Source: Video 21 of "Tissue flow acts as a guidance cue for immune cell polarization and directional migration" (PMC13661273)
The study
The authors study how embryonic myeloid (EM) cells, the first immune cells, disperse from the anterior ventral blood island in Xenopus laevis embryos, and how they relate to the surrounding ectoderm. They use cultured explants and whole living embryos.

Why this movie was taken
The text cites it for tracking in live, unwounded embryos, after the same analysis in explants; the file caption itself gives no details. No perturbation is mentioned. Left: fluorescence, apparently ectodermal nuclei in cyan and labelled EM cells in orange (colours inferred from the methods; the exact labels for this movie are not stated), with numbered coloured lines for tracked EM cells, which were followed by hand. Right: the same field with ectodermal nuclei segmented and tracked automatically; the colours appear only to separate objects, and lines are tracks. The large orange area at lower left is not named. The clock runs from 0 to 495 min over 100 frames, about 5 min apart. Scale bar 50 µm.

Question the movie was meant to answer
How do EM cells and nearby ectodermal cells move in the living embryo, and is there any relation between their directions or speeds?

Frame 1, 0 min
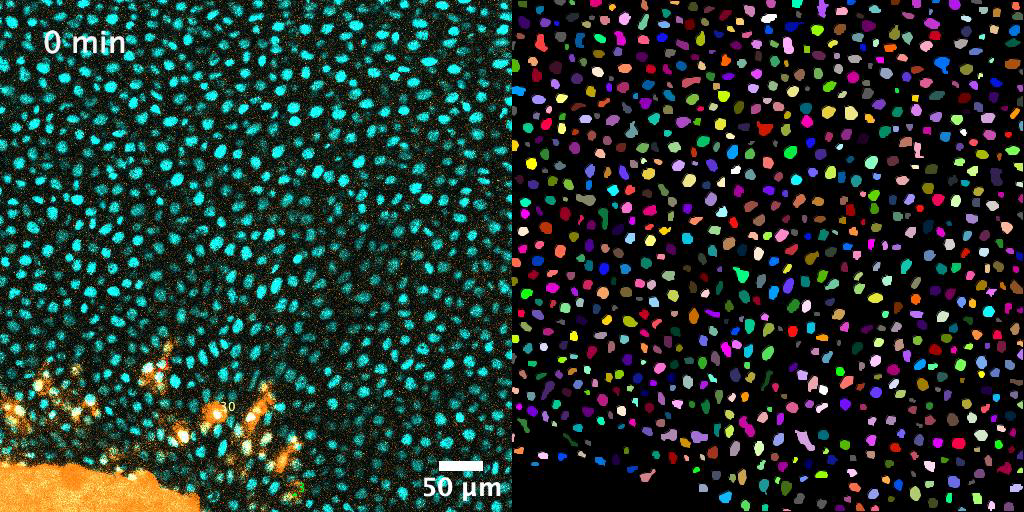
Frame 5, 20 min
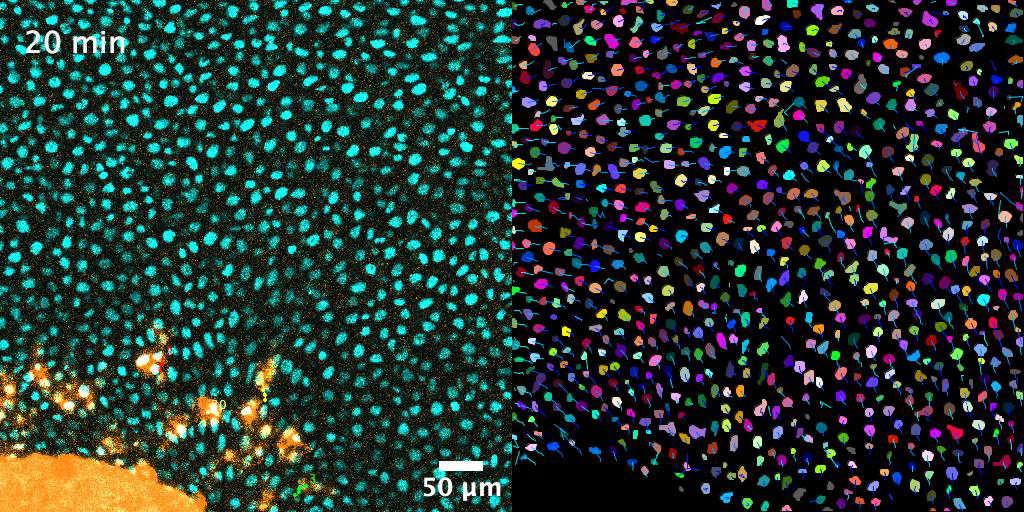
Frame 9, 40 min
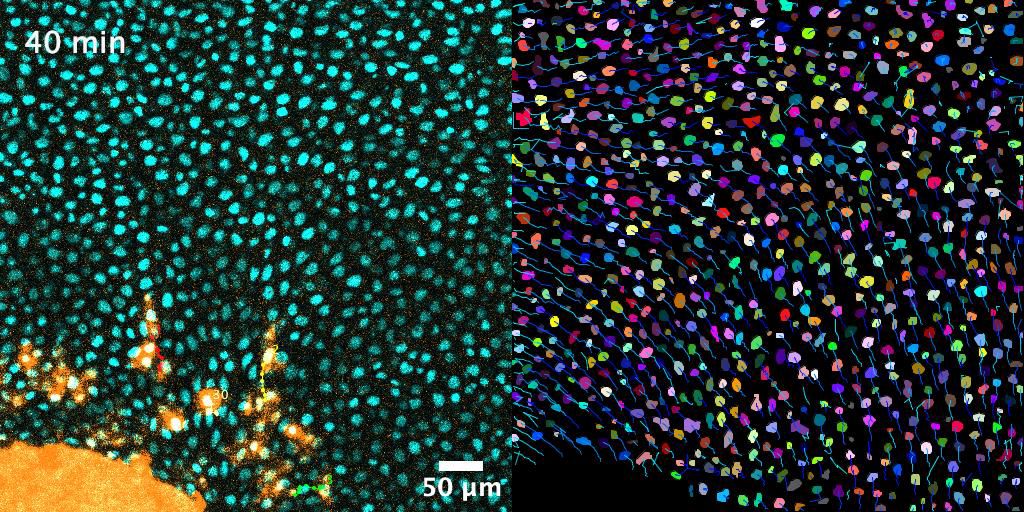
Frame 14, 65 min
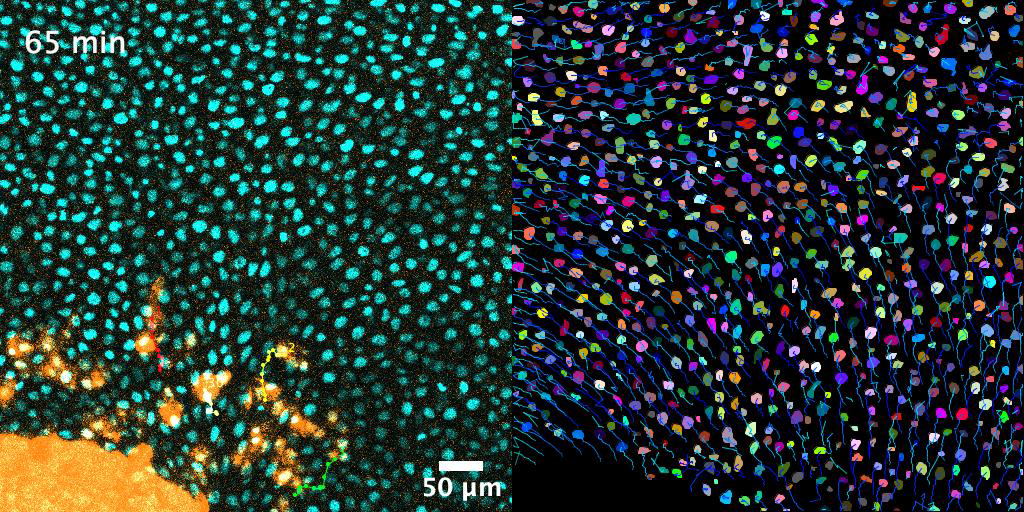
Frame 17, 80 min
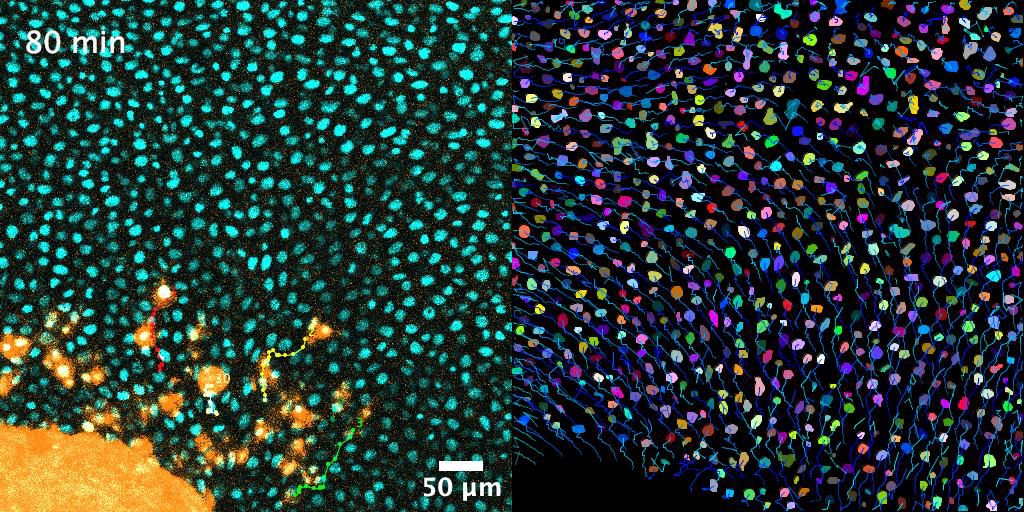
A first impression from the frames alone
Smooth round bodies may be a waiting EM state, or a different cell type or layer counted as EM. Seen: many round bodies are evenly bright and smooth, at times show no nucleus across them, look like the mass in texture, and often move at about sheet speed. Ragged cells are fainter and fast. Some round bodies appear to turn ragged and back, which supports a reversible low-adhesion state. Inference, alternative: some could be labelled cells held within the ectodermal sheet (e.g. shed or mixed from a labelled patch) with real EM cells passing beneath and mimicking a shape switch. Cell 30 does show a bright core early, so the class may be mixed. This matters because carried ectodermal-layer cells would create a false EM-ectoderm correlation.

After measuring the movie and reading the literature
Round immune cells slip slowly through frog skin
In one live frog embryo, 14 of 17 long-lasting smooth round labelled bodies slid past the skin cells rather than being carried with them, and a few changed between round and ragged, so many are probably crawling immune cells in a slower round shape, although their depth and cell type were not tested.

The question is whether the large smooth bodies are EM cells at rest or some other labelled cells.

The test that came out against me first. My hand-picked bodies had long spells with almost no host nuclei over them, suggesting lodging among skin cells. In 17 unselected round chains lasting at least 50 min, only 1 had significantly low nuclear cover, with three more near threshold. Pooled, round objects have 0.187 cover and nearby sheet 0.199. So 'no nucleus across them' is true of some spells in some bodies and is not a feature of the class. 

The bodies themselves are real: 428 round detections among 3,295, smooth partly because orange is clipped on display. They move less than ragged cells: relative to local nuclei 0.38 against 0.64 um/min, with nuclei at 0.23. Yet 14 of 17 chains slipped farther than the 95th centile of neighbouring nuclei. That argues against most being skin cells carried in the sheet, though touching bodies could exchange identity in my linking and inflate slip.

Do they change shape? By eye, about 4 of 17 show a fairly isolated body changing class, and only 2 of these go round and back. Body B is the longest example: round from about frame 41, lengthening at 78-86, ragged and gone by 95. In the authors' Video 22, one EM cell goes from axis ratio 2.6 to 1.02 and back to 2.3, which shows that an EM cell can do this. Video 2 shows rounded EM cells among ectodermal membranes.

Donor skin cells remain possible for a minority. Donors in the described grafts were labelled throughout, so dye alone does not identify EM cells, and the mass has almost no host nuclei. No myeloid marker or depth information exists here.

For the EM-ectoderm correlation the results are mixed. Round objects follow the sheet no more steeply over 30 min (0.85-1.01 against 1.14), but more tightly from frame to frame (0.56 against 0.42). A false correlation is neither shown nor excluded.

The paper reports reversible loss of protrusions ex vivo, movement within and under ectoderm, and its referees discussed shape transitions. Zebrafish macrophages switch shapes similarly. What remains is modest: apparent switching in a live unwounded embryo where sheet speed was the same near round and ragged objects. Cause, adhesion and 'waiting' are untested, in one embryo.

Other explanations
1. Donor ectoderm mixed into the host sheet. For: donors in the described grafts were dextran-labelled throughout, so dye does not prove identity; the mass has almost no host nuclei (0.65%); 3 of 17 chains did not exceed nuclear slip. Against: 14 of 17 did. Main class 0.15; some bodies 0.35.
2. Two cells or layers passing and mimicking a switch. Against for body B and the frame 44-69 body, which are fairly isolated; not excluded for body A or the other crowded chains. 0.2 as the reason for many apparent switches.
3. Division, death or engulfed debris. Chains of 50-255 min are mostly long for mitosis (established knowledge); not tested with a marker. 0.1.
4. Depth, scatter and clipping change the look of an otherwise unchanged cell. Contributes; depth is untested. 0.2 as the main reason for smooth v ragged.
5. Rounding because the sheet stops, as the paper shows elsewhere. Local sheet speed was equal near round and ragged objects, 0.33 um/min, so not supported here.

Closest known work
PMC13661273 (source, opened): EM cells round reversibly when ectoderm retracts ex vivo and lose protrusions under constraint in vivo; here some change shape in an unwounded embryo with the sheet still moving. PMC8115330 (opened, passages): zebrafish macrophages pass through round, amoeboid, star-like and elongated shapes, round being sparse; same switching, but around vessels. PMC4865533 (abstract only): radial intercalation in amphibian epiboly, background to the donor-ectoderm rival. PMC9194793 (abstract only): Drosophila macrophage tissue invasion. Left as new: only the live Xenopus example without an evident change in sheet speed.

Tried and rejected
Hand-chosen nuclei-free phases did not generalise to unselected chains (1 of 17); the lodged-in-the-nuclear-layer claim is withdrawn. Even in a check, a probe carried in a nuclear gap was as empty in 30-40% of trials. A blue-channel cover measure was contaminated by orange; replaced by the right panel. First automatic seed for body B was wrong. Scale bar misread in a check, corrected in a check. False-correlation worry: 30-min displacement against sheet has slope 0.85 for always-round, 1.01 for mostly round and 1.14 for never-round, so round bodies are not the sole source; but frame-to-frame correlation is higher for round (0.56 v 0.42), which goes the other way. Shared frame drift was not removed from either.

